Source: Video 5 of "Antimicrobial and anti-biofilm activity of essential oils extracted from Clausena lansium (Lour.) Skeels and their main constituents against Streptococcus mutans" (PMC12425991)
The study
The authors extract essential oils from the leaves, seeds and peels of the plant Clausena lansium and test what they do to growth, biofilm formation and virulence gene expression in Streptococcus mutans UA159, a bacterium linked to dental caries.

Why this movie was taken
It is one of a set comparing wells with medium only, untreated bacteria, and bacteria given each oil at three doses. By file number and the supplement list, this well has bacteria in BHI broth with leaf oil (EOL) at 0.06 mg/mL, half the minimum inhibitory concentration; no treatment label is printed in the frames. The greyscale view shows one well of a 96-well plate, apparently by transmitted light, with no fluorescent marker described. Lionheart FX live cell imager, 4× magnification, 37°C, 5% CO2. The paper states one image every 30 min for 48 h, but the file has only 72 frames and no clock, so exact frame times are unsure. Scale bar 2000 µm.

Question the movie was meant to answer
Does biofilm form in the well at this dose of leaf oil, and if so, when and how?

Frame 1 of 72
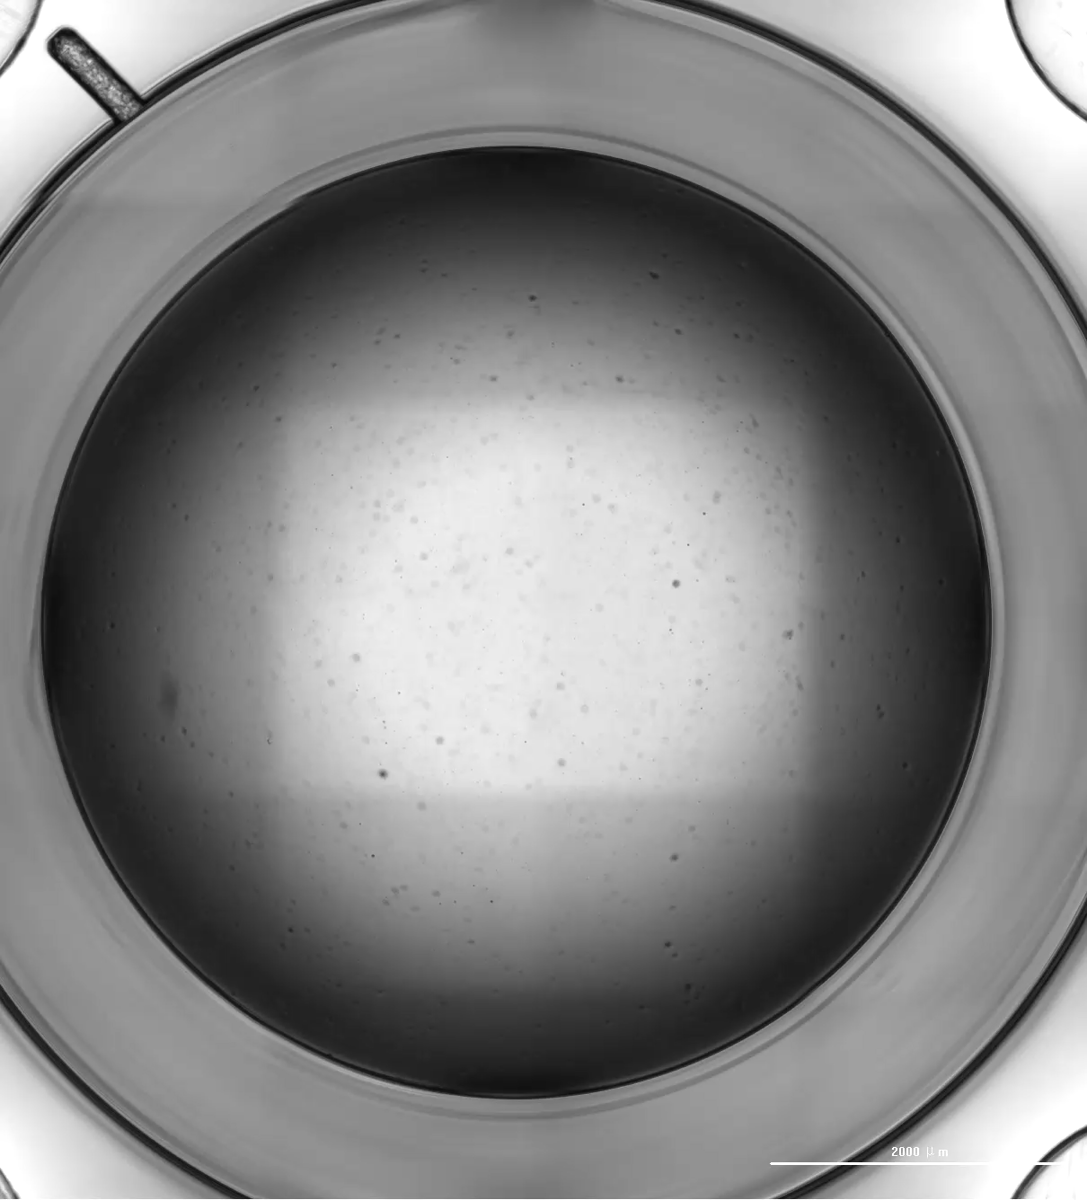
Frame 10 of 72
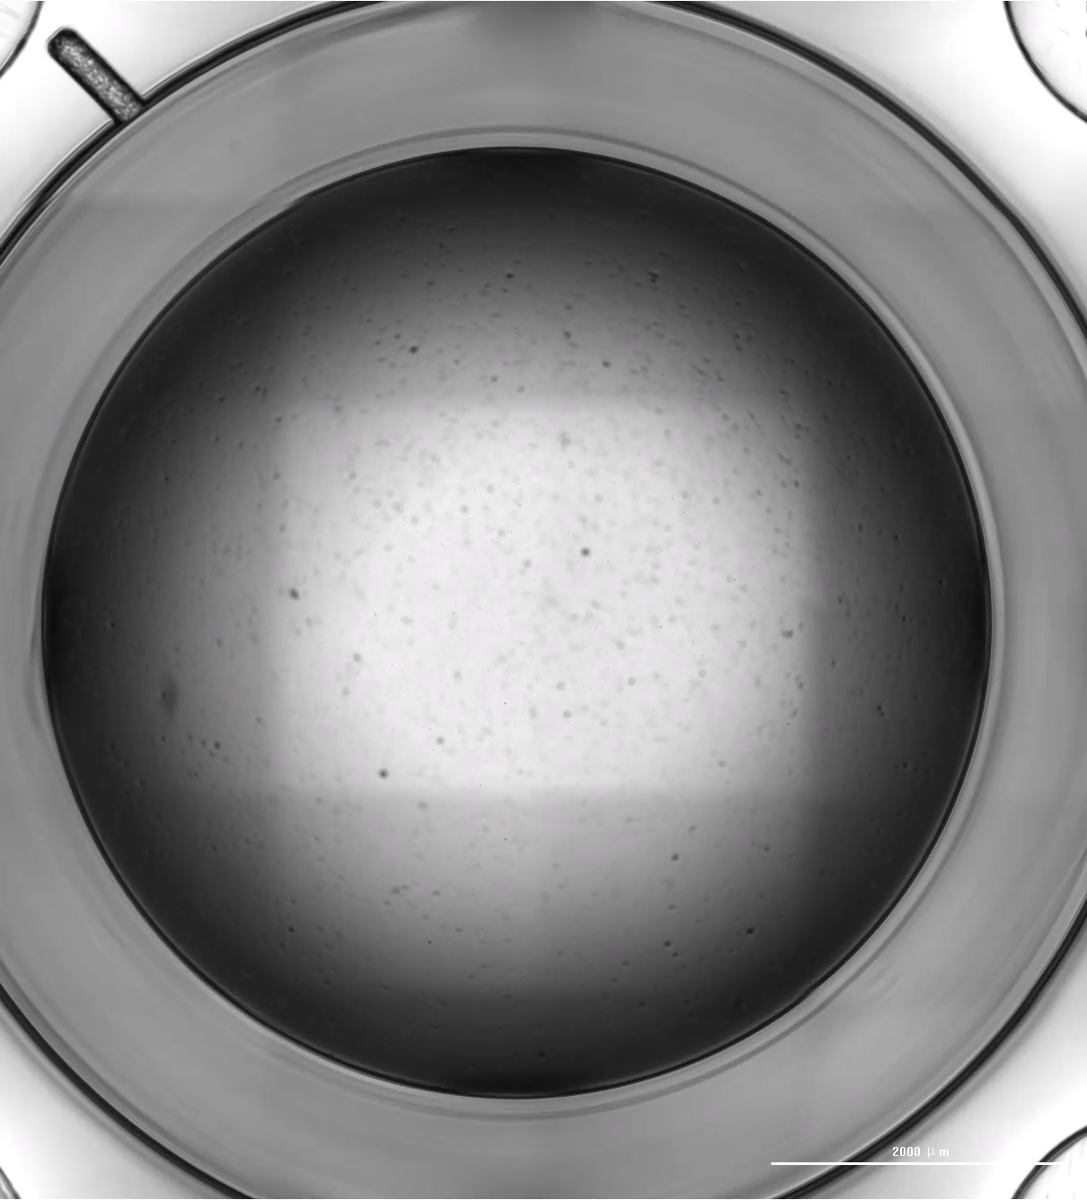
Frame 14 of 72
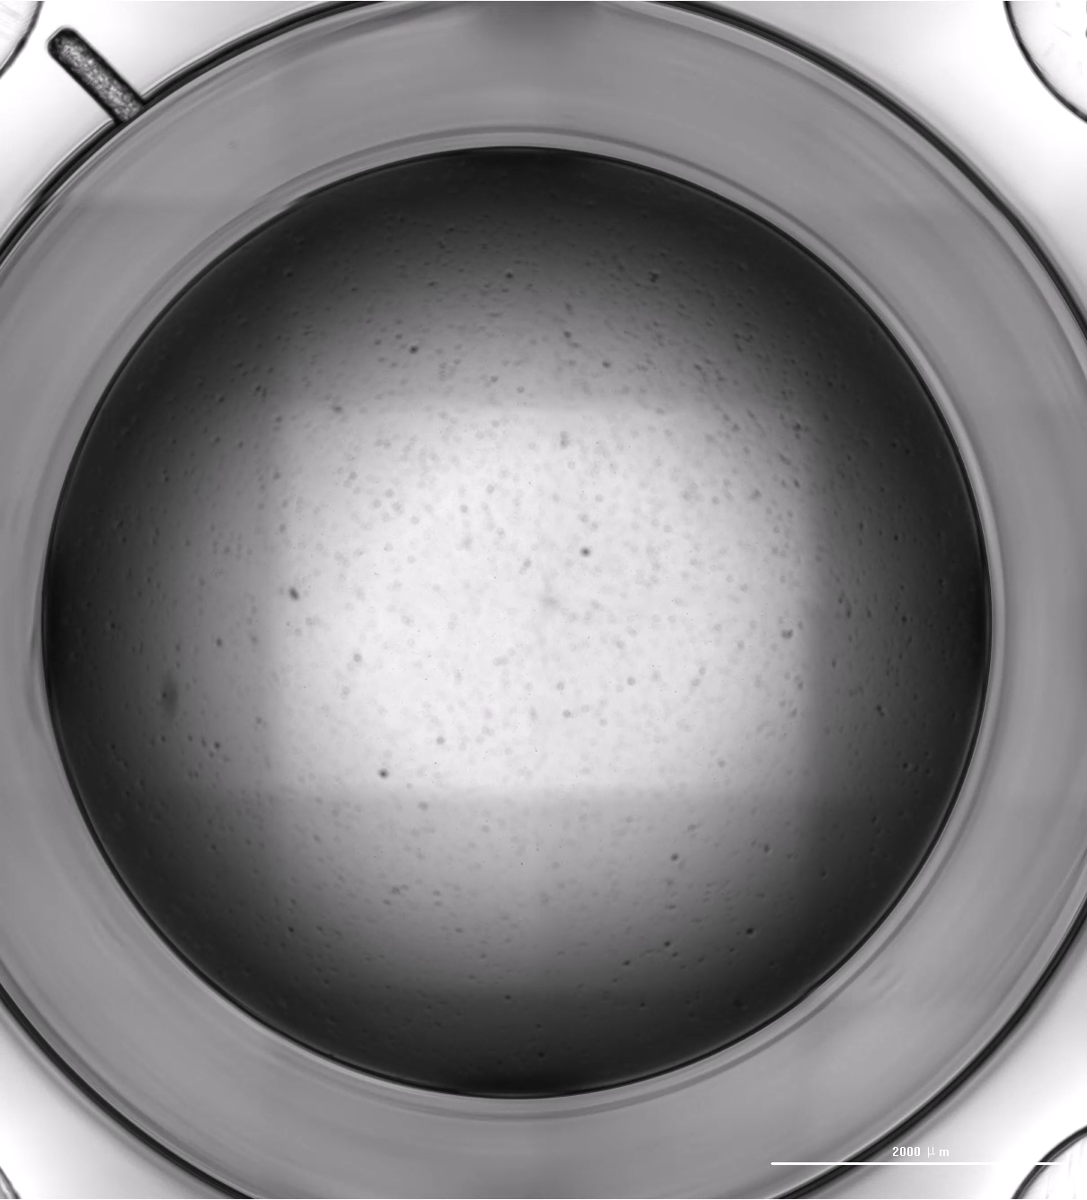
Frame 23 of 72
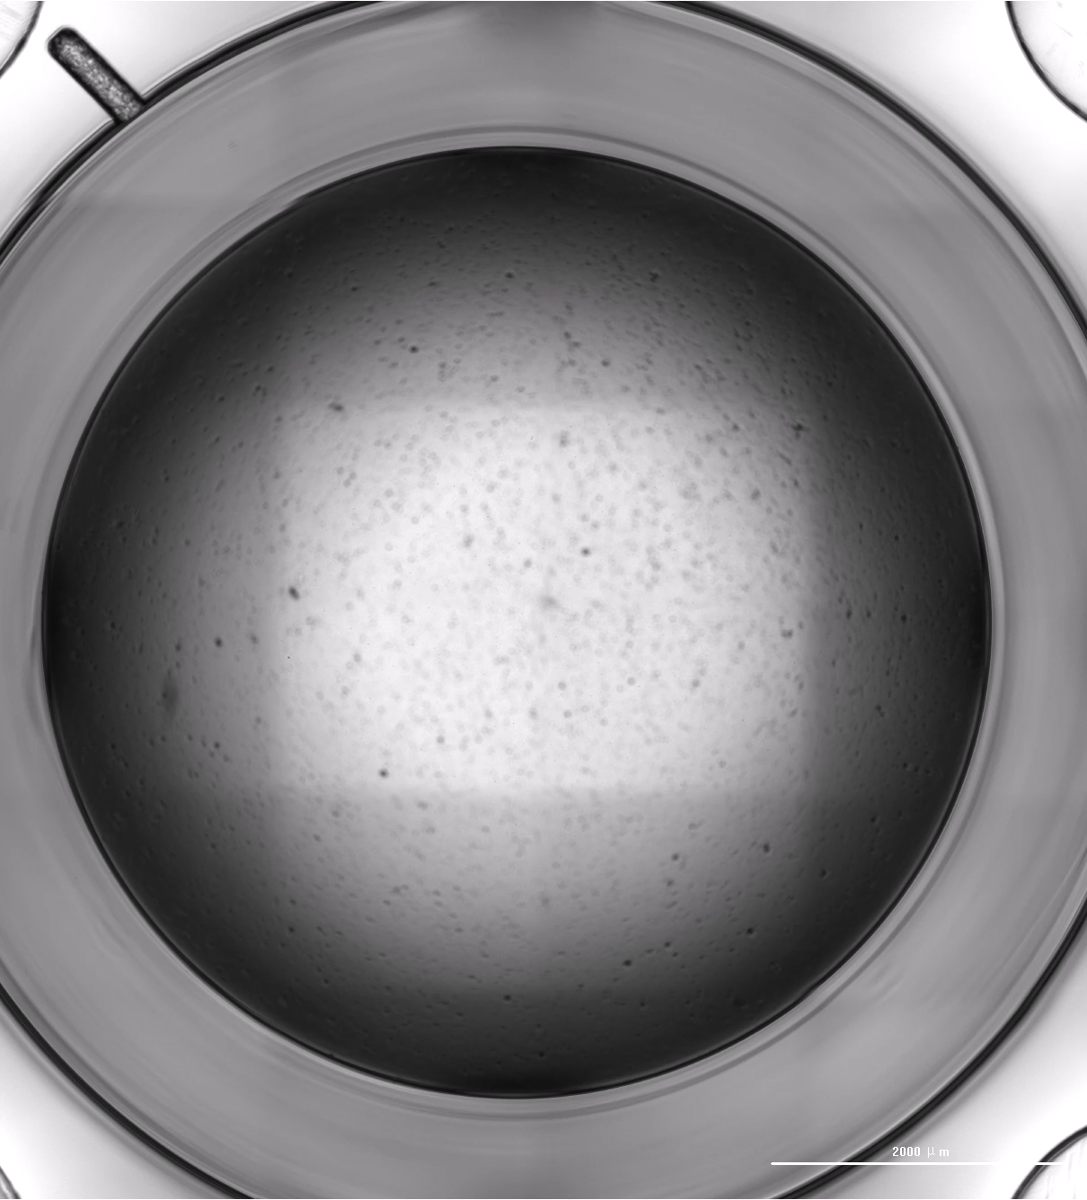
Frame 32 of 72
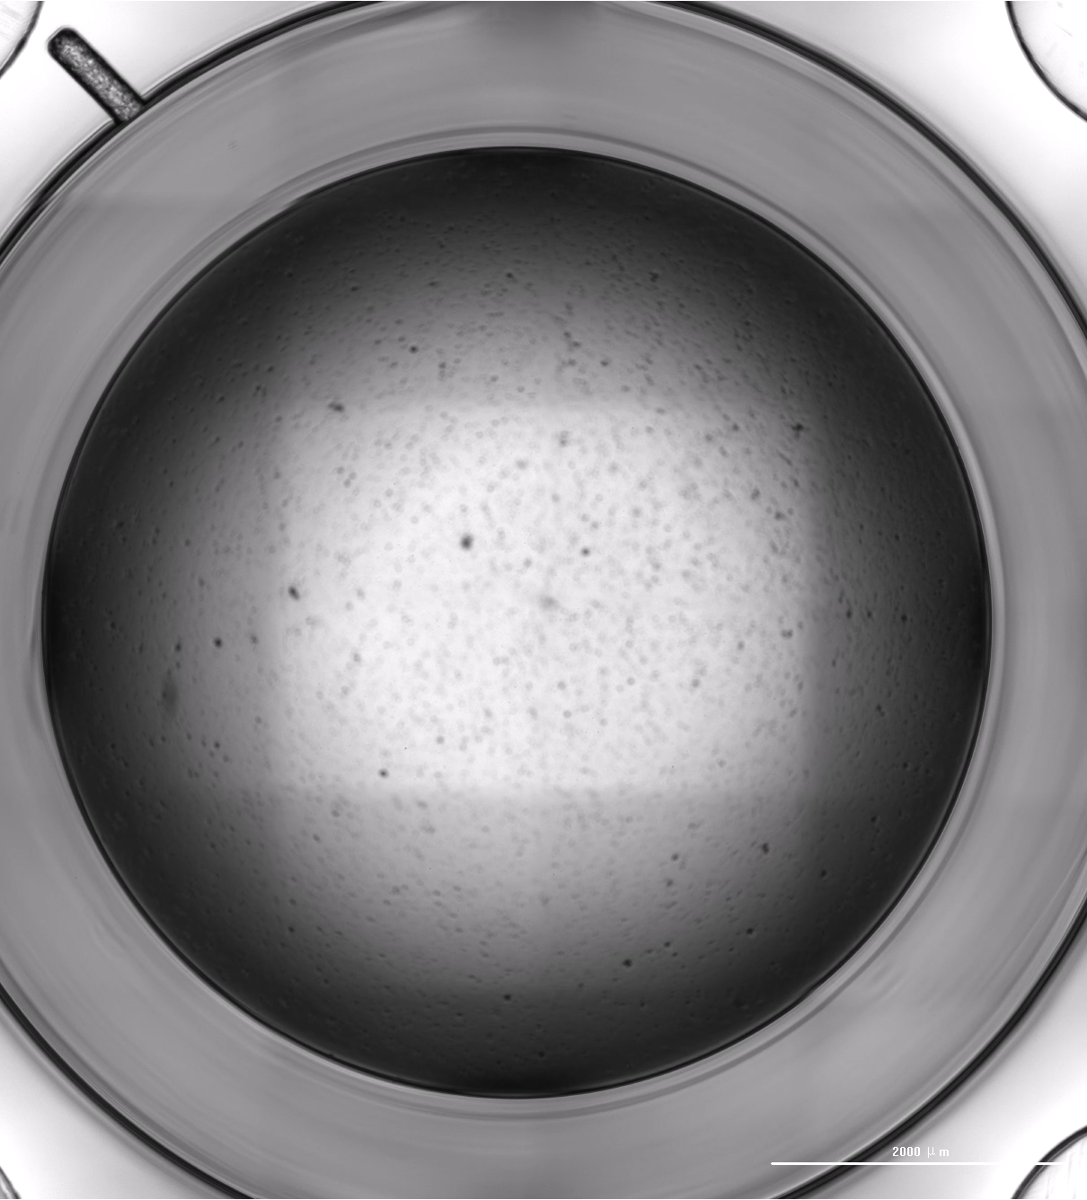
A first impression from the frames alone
The oldest colony may need no lag: one survivor dividing at a normal rate could explain it. The notes put this colony at roughly 70 µm by frame 32. A packed clump of that size would hold very roughly 100,000 cocci, about 17 doublings from one cell. Over the estimated 15.5 to 21 h, that means a doubling time of about 1 to 1.2 h, near ordinary growth in rich medium. The later area doubling of 1.5 to 2 h also gives about 1 to 1.3 h per volume doubling if the colony grows in all directions. So the apparent delay could be mainly killing down to a few founders, with little lag. The faint spot already present from about frame 9 points the other way, because a pre-existing clump of that size that later grows would imply a true lag. Deciding between these changes what the oil is thought to do.

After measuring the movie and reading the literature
Oil-treated colony: no lag needed, but not shown
The first colony to appear in one well with a half-inhibitory dose of leaf oil could have grown steadily from a very small founder, but the movie cannot count that founder or show when it began dividing, so killing and delay cannot be told apart at this dose.

The tests that would decide this, early viable counts and tracking of single founders, cannot be run here. The question is whether the first colony in half-MIC leaf oil hides a lag, or is one survivor dividing steadily from the start.

The colony is real and stays put. Its dark area at frame 32 matches the reader's 70 µm, but static specks are equally wide, so that diameter is at the blur limit and cannot be turned directly into 100,000 cells. Integrated darkness suggests roughly 10^4 cells if translucent, 10^5 if compact: 13-17 doublings from one cell. This conversion is uncalibrated inference.

Darkness of the first colony doubles in 3.1 frames; 23 colonies double in area in a median of 3.0 frames. Mass doubling lies between 2 and 3 frames, so 10-15.5 doublings fit before frame 32. One founder without lag is just possible at the fast end; at the slow end some tens of cells are needed. Growth is not untouched: untreated turbidity doubles in about one frame, though a published UA159 value in BHI, 93 min, is close to the colony rate.

The faint early spot is real but darkens almost linearly, as neighbouring specks do. Of eight other sites fitted, two have a comparable earlier speck, three are near noise and three have none. A visible dormant clump is not generally required, but is not excluded for the oldest colony.

The other 22 of 23 colonies reach the same size 5-17 frames later at similar rates, unrelated to distance from the first. At the fast rate all 22 are too late for one cell without lag; at the slow rate none is. This one well cannot choose.

Other doses disagree. At MIC (Video 4), 3 of 3 measurable colonies appear at frames 62-65 with faster area doubling. Killing to one cell cannot delay a colony that far, so lag or very slow early growth is needed; the images are blurred and n is small. In Video 11, colonies start at frame 12.7 (n=33), too early for single cells at the measured rate. Video 8 is mixed. Blank and untreated wells show no such colonies.

The paper reports dose-dependent delay, without counts, rates or lag. Early killing plus adaptation of few survivors is already proposed for another oil, and longer latency with slower growth is known in S. mutans with carvacrol.

Verdict: feasible for one colony, undecided at this dose, insufficient at the next.

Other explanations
1. Single survivor, no lag, oldest colony only: 30%. For: 15.5 doublings fit at the fast rate, within 13-17. Against: only about 10 fit at the slow rate; the control doubles faster; in Video 11 the earliest colonies (first at frame 12.7 of 33 measured) have time for only 5-8 doublings, so clumped founders or faster early growth occur in a sister well. As an account of all colonies it fails for 22 of 23 at the fast rate, but survives at the slow rate if founders hold 1 to about 50 cells.
2. Dormant visible clump that restarts: 25% for the oldest colony. For: spot from about frame 9, baseline 7.5-8, about twice a normal speck. Of 8 other sites fitted, 2 also have a speck-like baseline (4.25, 3.47). Against: 3 of 8 have none (0.34, 0.16, -1.5) and 3 of 8 are near noise (1.6-1.8).
3. Loss of volatile oil, or adaptation, releases growth after hours: 35% as a contributor, overlapping the others. For: colonies at MIC are later, not slower. Against: no oil measurement.
4. Later colonies are fragments of the first: 10%. Distance does not predict emergence (Spearman 0.14, p=0.46, n=30).
5. Debris, droplets or imaging artefact: under 5%. Blank has 1-2 specks versus 101-222 here; MBC panels look clean; growth is exponential in place.

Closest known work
Nearest: PMC4220960 (opened). Half-MIC Litsea oil lengthens E. coli lag to about 12 h; the authors already suggest early loss of live cells, then a few survivors needing time to adapt. Same ambiguity; bulk OD, other species and oil.
PMC9785330 (opened): sub-inhibitory carvacrol prolongs latency and lowers growth slope in S. mutans. Same species and double effect; bulk OD, no colonies.
PMC4313941 (opened): citral affects Listeria lag and rate, depending on inoculum; discussed as spread of individual lag times.
PMC7528005 (opened): colony appearance time as a proxy for single-cell lag; S. aureus on agar.
PMC4399832 (opened): UA159 in BHI doubles in 93±3 min under oil overlay, so 80-120 min here is ordinary by that standard.
PMC6172231 and PMC10117806: search abstracts only.
Left as new: only the per-colony emergence times and rates for S. mutans in this oil, without a decided cause.

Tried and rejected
A pure exponential through the early spot (doubling 7.3 frames, frames 9-25) was rejected because a line fits better. Raw diameter as colony size was rejected as blur-limited. Satellite seeding was tested by distance and not supported. Disc density of the first colony after about frame 42 was dropped because it fills the background ring. Merged traces were cut before rate fits, so rates come from 23 colonies. Positive control: the same density measure finds the known colonies; 60 random positions give medians near 0. Results against a single neat account: density doubling at 8 other sites ranges 2.4-3.7 frames; Video 8 is mixed, its 16 colonies reaching 100 px at frames 27-40 with area doubling about 2.0 frames; Video 11 colonies come too early for single cells.

